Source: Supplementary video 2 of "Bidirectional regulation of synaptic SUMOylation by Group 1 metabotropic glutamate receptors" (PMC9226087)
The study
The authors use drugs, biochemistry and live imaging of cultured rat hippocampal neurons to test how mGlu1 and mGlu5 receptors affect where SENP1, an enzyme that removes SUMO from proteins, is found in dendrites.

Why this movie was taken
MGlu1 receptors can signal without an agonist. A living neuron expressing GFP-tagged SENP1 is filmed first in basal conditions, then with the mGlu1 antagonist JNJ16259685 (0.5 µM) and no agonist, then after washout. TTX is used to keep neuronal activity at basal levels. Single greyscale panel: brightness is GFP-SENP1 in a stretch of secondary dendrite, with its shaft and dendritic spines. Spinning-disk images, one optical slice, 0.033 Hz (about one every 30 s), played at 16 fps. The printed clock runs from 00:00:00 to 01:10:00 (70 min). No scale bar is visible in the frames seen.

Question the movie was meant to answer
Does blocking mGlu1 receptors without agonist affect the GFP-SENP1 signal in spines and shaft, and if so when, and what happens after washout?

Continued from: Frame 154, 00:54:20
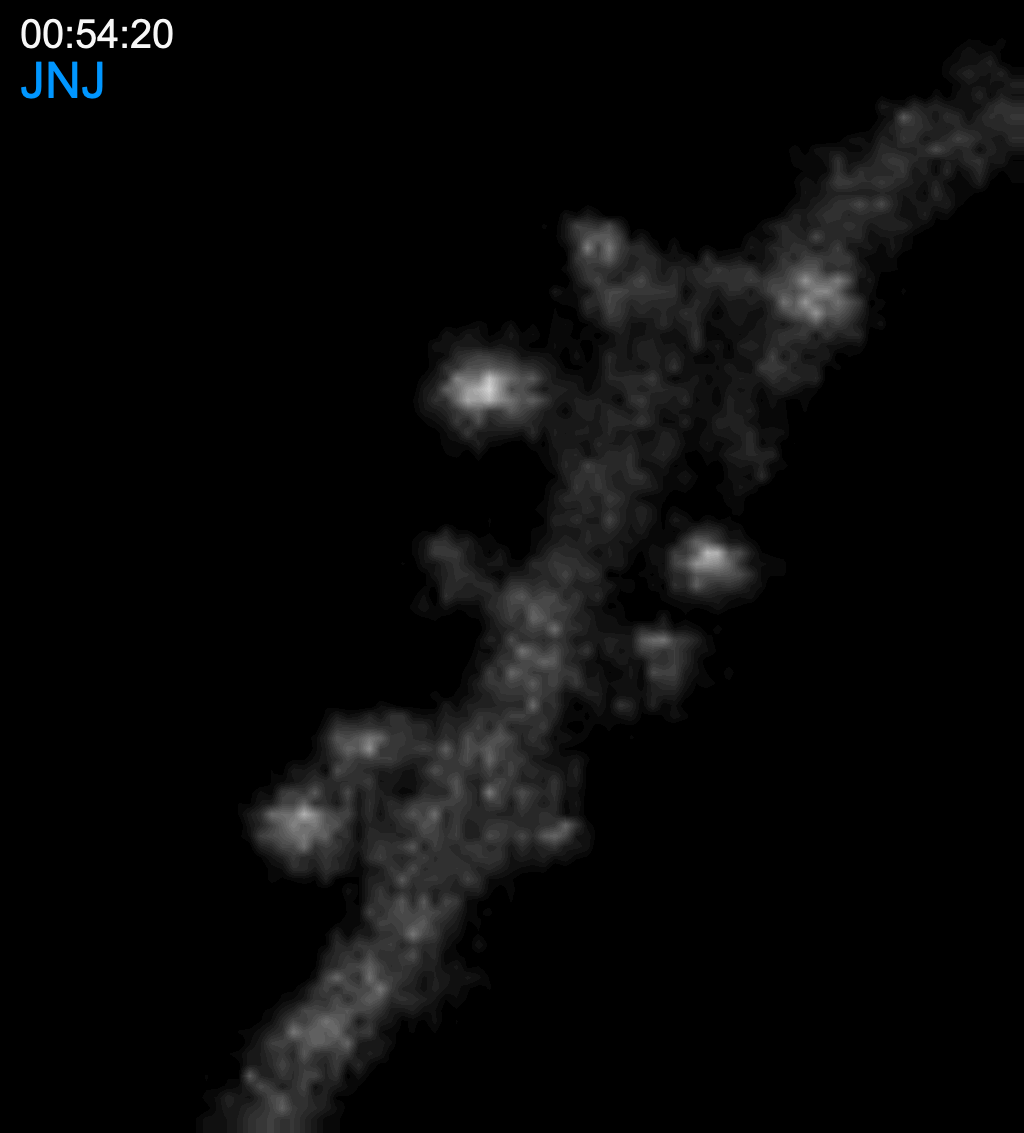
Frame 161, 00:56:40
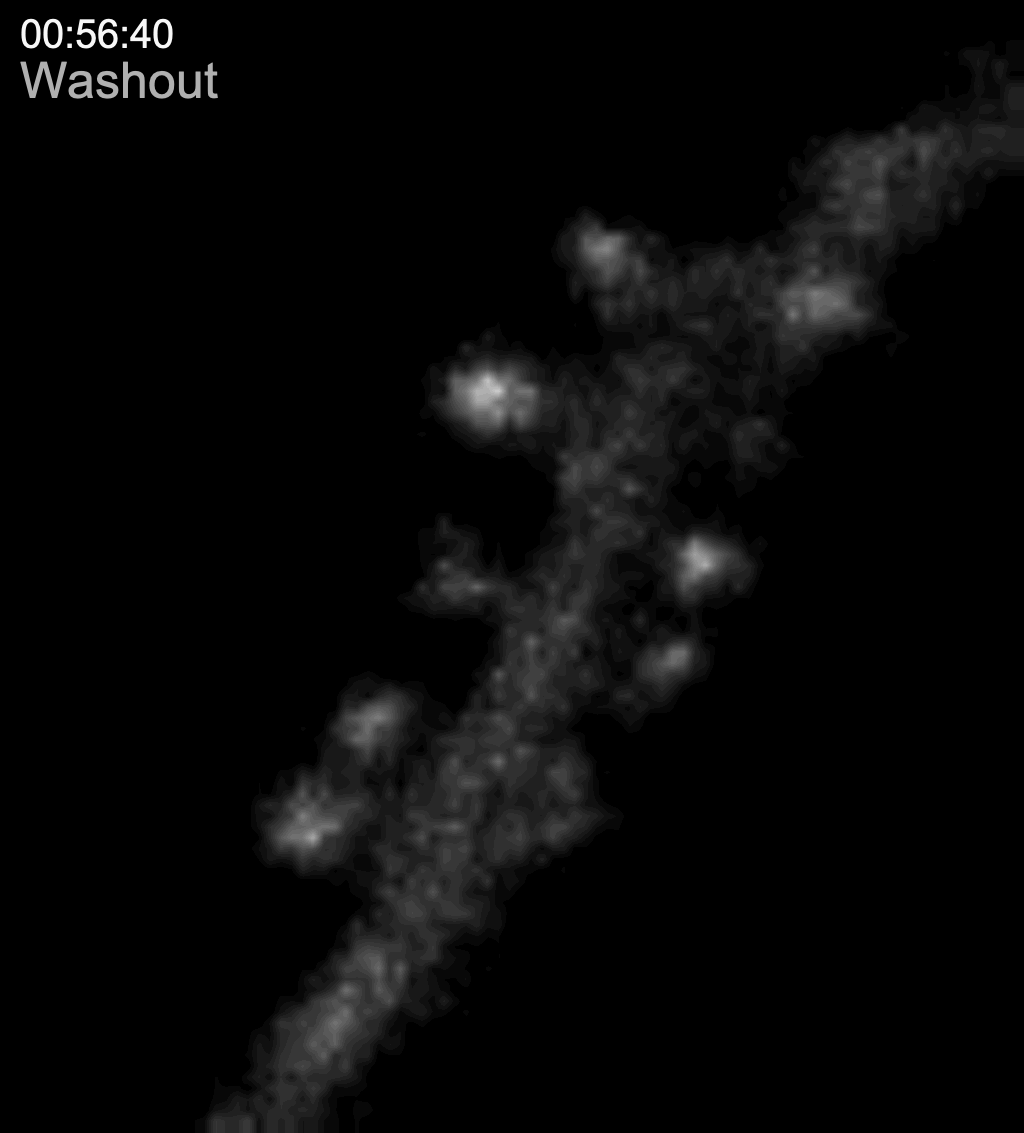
Washout is marked from 00:55:20, so the neuron has had about 1 min 20 s to clear JNJ16259685 after roughly 45 min of blockade, and its SENP1 distribution has not visibly changed. The large left-flank and upper mid-right heads keep bright cores across the switch, and the shaft between them shows no sudden gain or loss. The medium change itself therefore did not disturb the signal.

An early response would be surprising. The antagonist binds mGlu1 tightly in other work, so it probably leaves slowly, and Gq signalling would then have to resume before SENP1 exchange could adjust.

Local reshaping continues. The upper head of the lower-left pair rounds up and moves away from the shaft, the lower mid-right head compacts while staying modest in signal, and the swelling at the bend flattens and dims. These differ in direction, as they did under blockade, so none can be assigned to washout.

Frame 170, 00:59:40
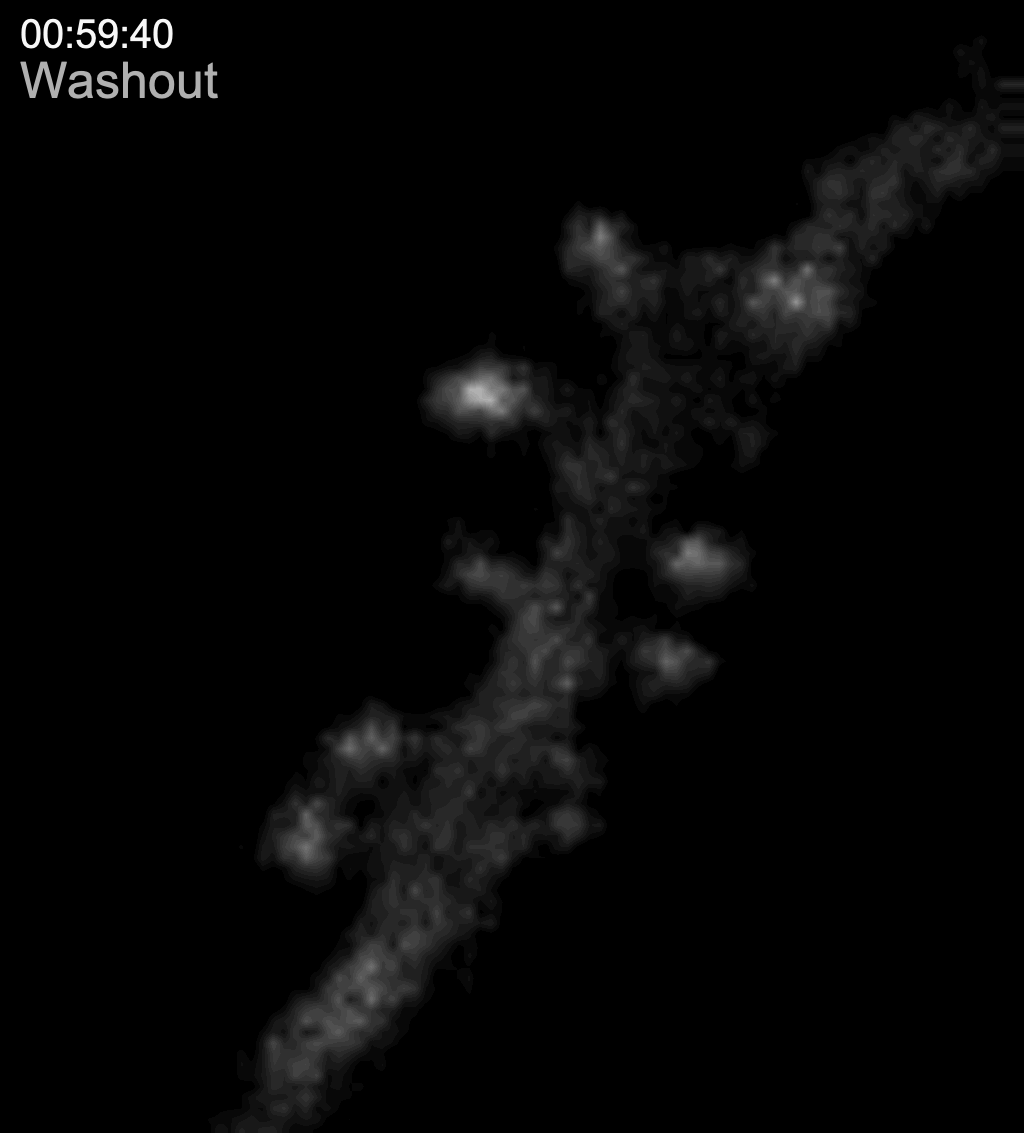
After 4 min 20 s of washout, the spines show no gain or loss of SENP1, separate from the shaft, that marks the return of mGlu1 signalling. The large left-flank head keeps its strong signal up to 00:59:20, while the upper mid-right head softens from about 00:59:00. At 00:59:40 heads and shaft dim together, by about a third, within 20 s. A shift of SENP1 between compartments should make them diverge, so a brief focus or illumination change is more likely than a response of the neuron.

Beneath this, the spines keep remodelling, probably through actin. The upper head of the lower-left pair stays rounded until about 00:58:40, then flattens and reaches back toward the shaft, reversing its earlier outward movement. The mid-left spine stays dim, but a link to the shaft appears by 00:59:20. On the right flank opposite the lower-left pair, a protrusion changes from a broad flank to a point and then a small, faint head. It sits well up the shaft from the small low-right spine seen at the start, which is no longer detectable. Residual antagonist could still be limiting recovery.

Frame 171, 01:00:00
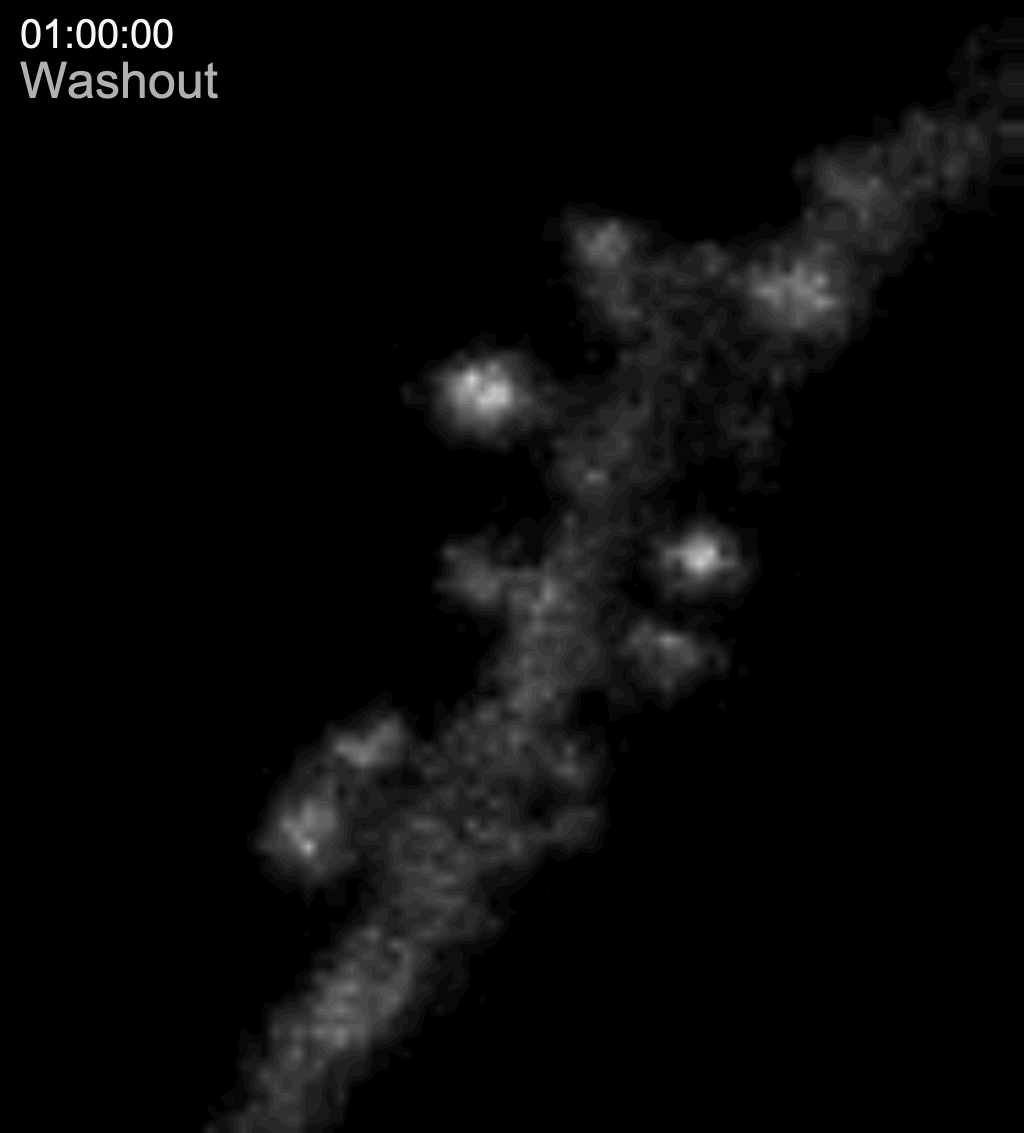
After 4 min 40 s of washout, SENP1 signal recovers within 20 s across heads and shaft alike, so the dimming at 00:59:40 was not a lasting loss of enzyme. Both compartments fell by about a third and came back together, with the dimmest structures most affected. That pattern fits a field-wide change in illumination or focus, and no shift between spines and shaft has emerged.

On top of this, single heads differ. The upper mid-right head regains a compact bright core, while the small spine at the top of the bend becomes softer, probably through local head movement. The large left-flank head also rounds up, and the dim mid-left spine gathers into a fuller head still linked to the shaft, probably through actin-driven reshaping. The right-flank protrusion opposite the lower-left pair spreads from a small head into a short extension. None of this can yet be assigned to returning mGlu1 signalling.

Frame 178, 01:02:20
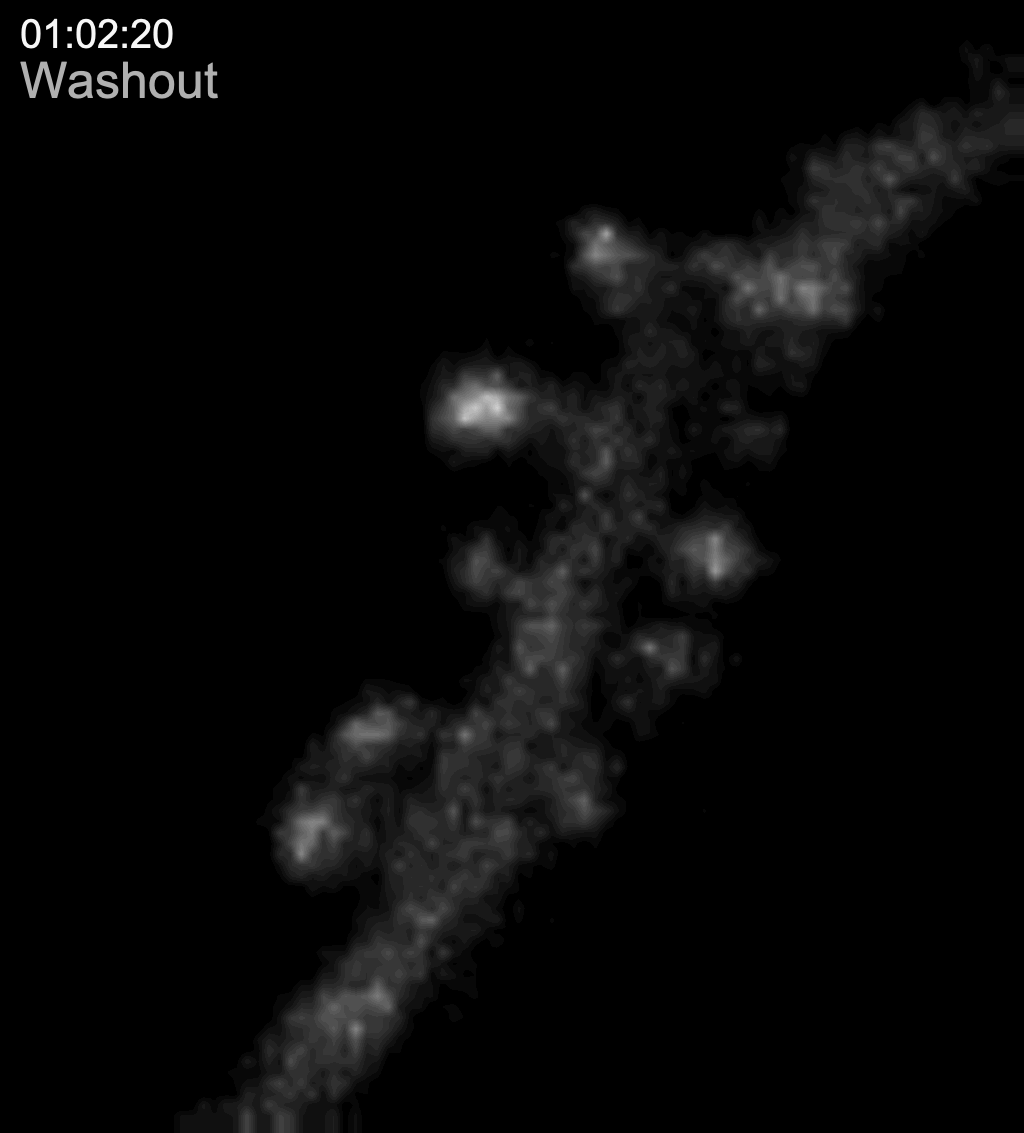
After 7 min of washout, the spines keep the SENP1 signal they gained under blockade: the large left-flank head holds about twice its basal signal, and the upper mid-right head well over twice. That upper mid-right head changes from a compact bright core into a fuller, softer head, mainly from 01:01:20. Its signal spreads as its peak falls, so decompaction or tilting explains this at least as well as SENP1 leaving. Its lower neighbour also becomes diffuse by 01:02:00.

The shaft beside the lower-left pair dims by about 15% at 01:02:00, without a fall in the nearby heads, so the spine-to-shaft balance moves further toward spines. A slight local change of focus would do the same.

The mid-left spine's link to the shaft is clearest at 01:00:20, then weakens, and its head ends small and dim, so its fuller shape was brief. The right-flank protrusion opposite the lower-left pair gathers into a short, blunt head against the shaft, probably through actin remodelling.

Nothing yet reverses the gain. Residual antagonist could delay recovery, or the gain may not depend on mGlu1 at all.

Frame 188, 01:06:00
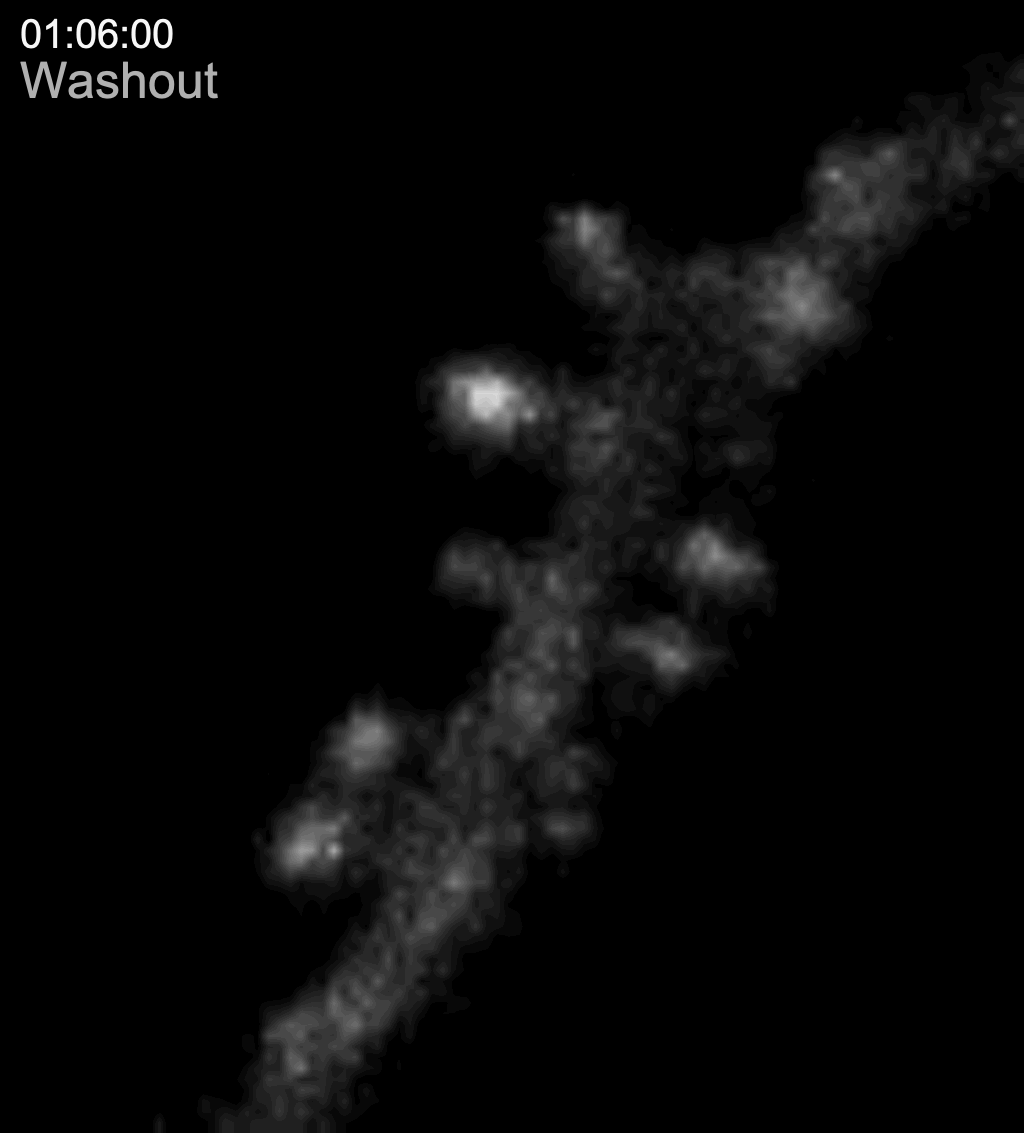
After 10 min 40 s of washout, the spines still hold the SENP1 signal they gained, while parts of the shaft stay weaker than in basal conditions: by about a fifth beside the lower-left pair and about a quarter beyond the bend. The large left-flank head keeps its strong core at nearly twice basal. The upper mid-right head regains a compact core by 01:03:00, holds it to about 01:04:00, then softens and flattens. Its earlier softening was therefore brief, favouring reshaping or tilting over lasting SENP1 loss. Averaged over the clearest heads, the spine signal is now about 1.6 times the shaft signal.

The small spine at the bend stretches into a tapered protrusion continuous with the shaft, fading around 01:04:40 before its tip partly returns. The mid-left head remains dim but regains its link to the shaft. By 01:05:00 the right-flank protrusion opposite the lower-left pair resolves into two small, faint bodies, still separate at 01:06:00: probably a head and its base, or two overlapping spines.

This remodelling continues much as it did under blockade. SENP1 balance has not moved back toward basal, although residual antagonist may remain.

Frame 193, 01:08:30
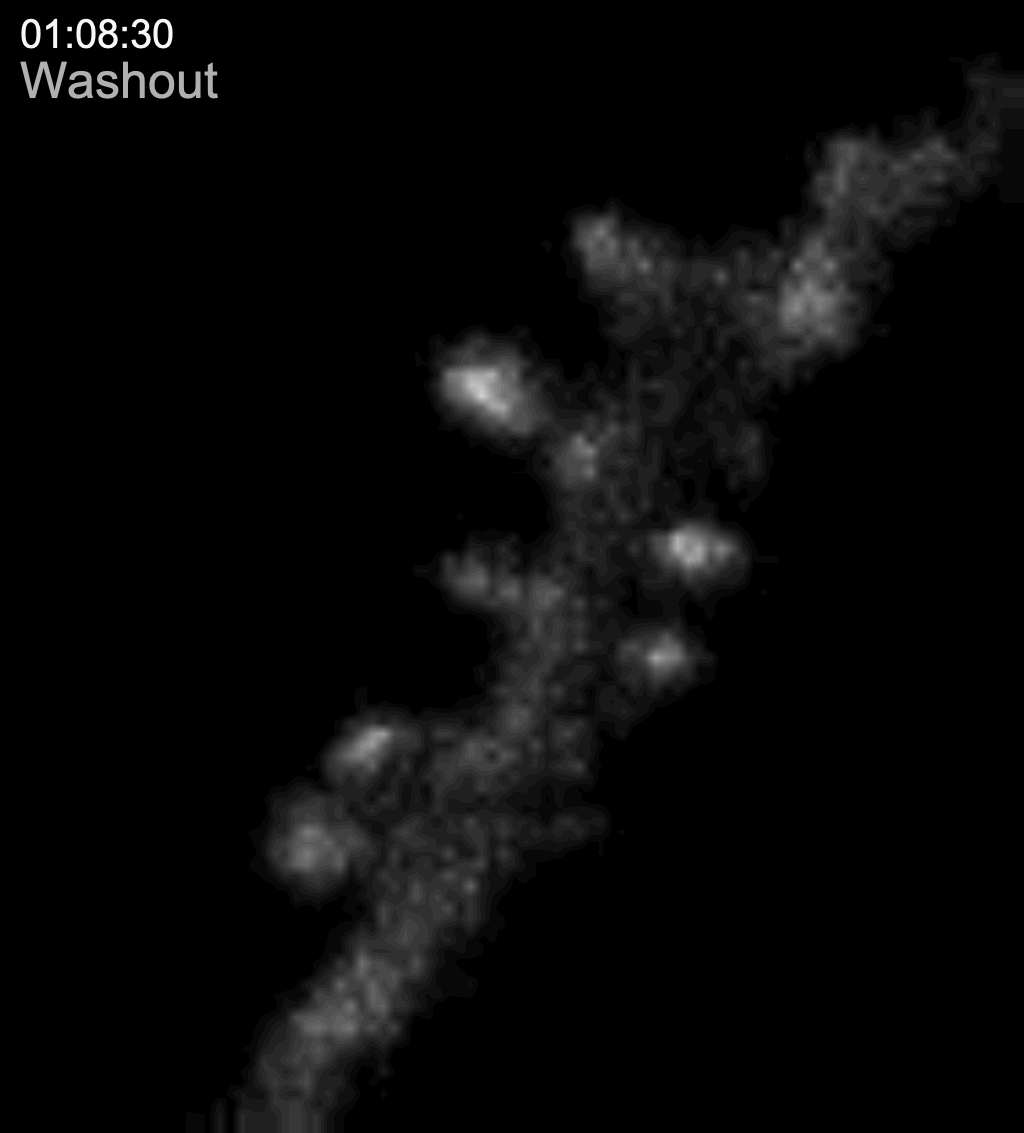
After 13 min 10 s of washout, the spines have not returned toward their basal SENP1 signal, and one more head now exceeds it. The lower mid-right head contracts from a streak into a small, compact head and reaches about one and a half times its basal signal. Its upper neighbour rounds by 01:06:30 and keeps a bright core as it widens again. Meanwhile the lower head of the lower-left pair softens, recovers at 01:08:00, then spreads and dims, as its upper partner elongates around a bright core. These short, opposite changes suggest actin-driven reshaping or tilting more than SENP1 redistribution.

The large left-flank head stays at about twice basal as it stretches toward the shaft, where a small patch sharpens at 01:08:30, possibly the base of its neck. The two right-flank bodies opposite the lower-left pair blur together, then end as a patch against the shaft and a separate thin protrusion below it, which favours two overlapping protrusions over one head and its base.

A gain that persists and even spreads after washout is not what prompt recovery of tonic mGlu1 signalling should give, unless the antagonist is still bound.

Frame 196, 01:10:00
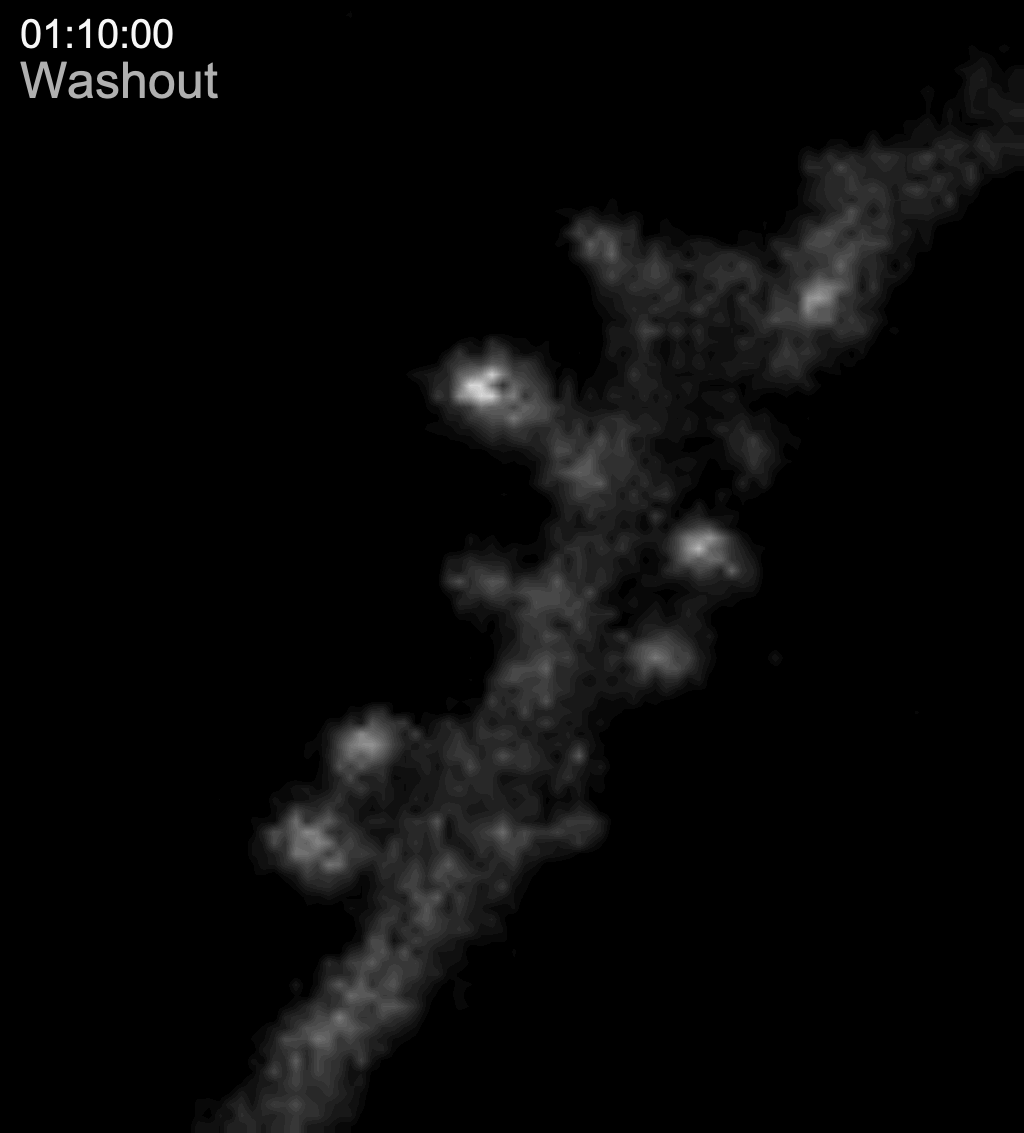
After 14 min 40 s of washout, the dendrite ends the recording with more SENP1 signal in most of its clearest spines, relative to the shaft, than at the start. The large left-flank head ends at about twice its basal signal, the upper mid-right head above two and a half times, and the lower head of the lower-left pair and the lower mid-right head at about one and a half times. The mid-left spine and the spine at the bend remain near basal. The shaft is weaker beside the lower-left pair and beyond the bend but unchanged lower down.

The patch at the base of the large left-flank head spreads into a diffuse area by 01:09:00, so it was not lasting enrichment. The lower mid-right head softens again, keeping most of its gain, and the upper head of the lower-left pair ends rounder. The right-flank protrusion opposite that pair resolves into a small head on a thin neck joined to the shaft, supporting a separate spine there.

Washout has therefore not restored the basal distribution. Lasting retention, residual antagonist, or slow growth of the heads unrelated to mGlu1 could each explain this; a vehicle recording and a volume marker would separate them.

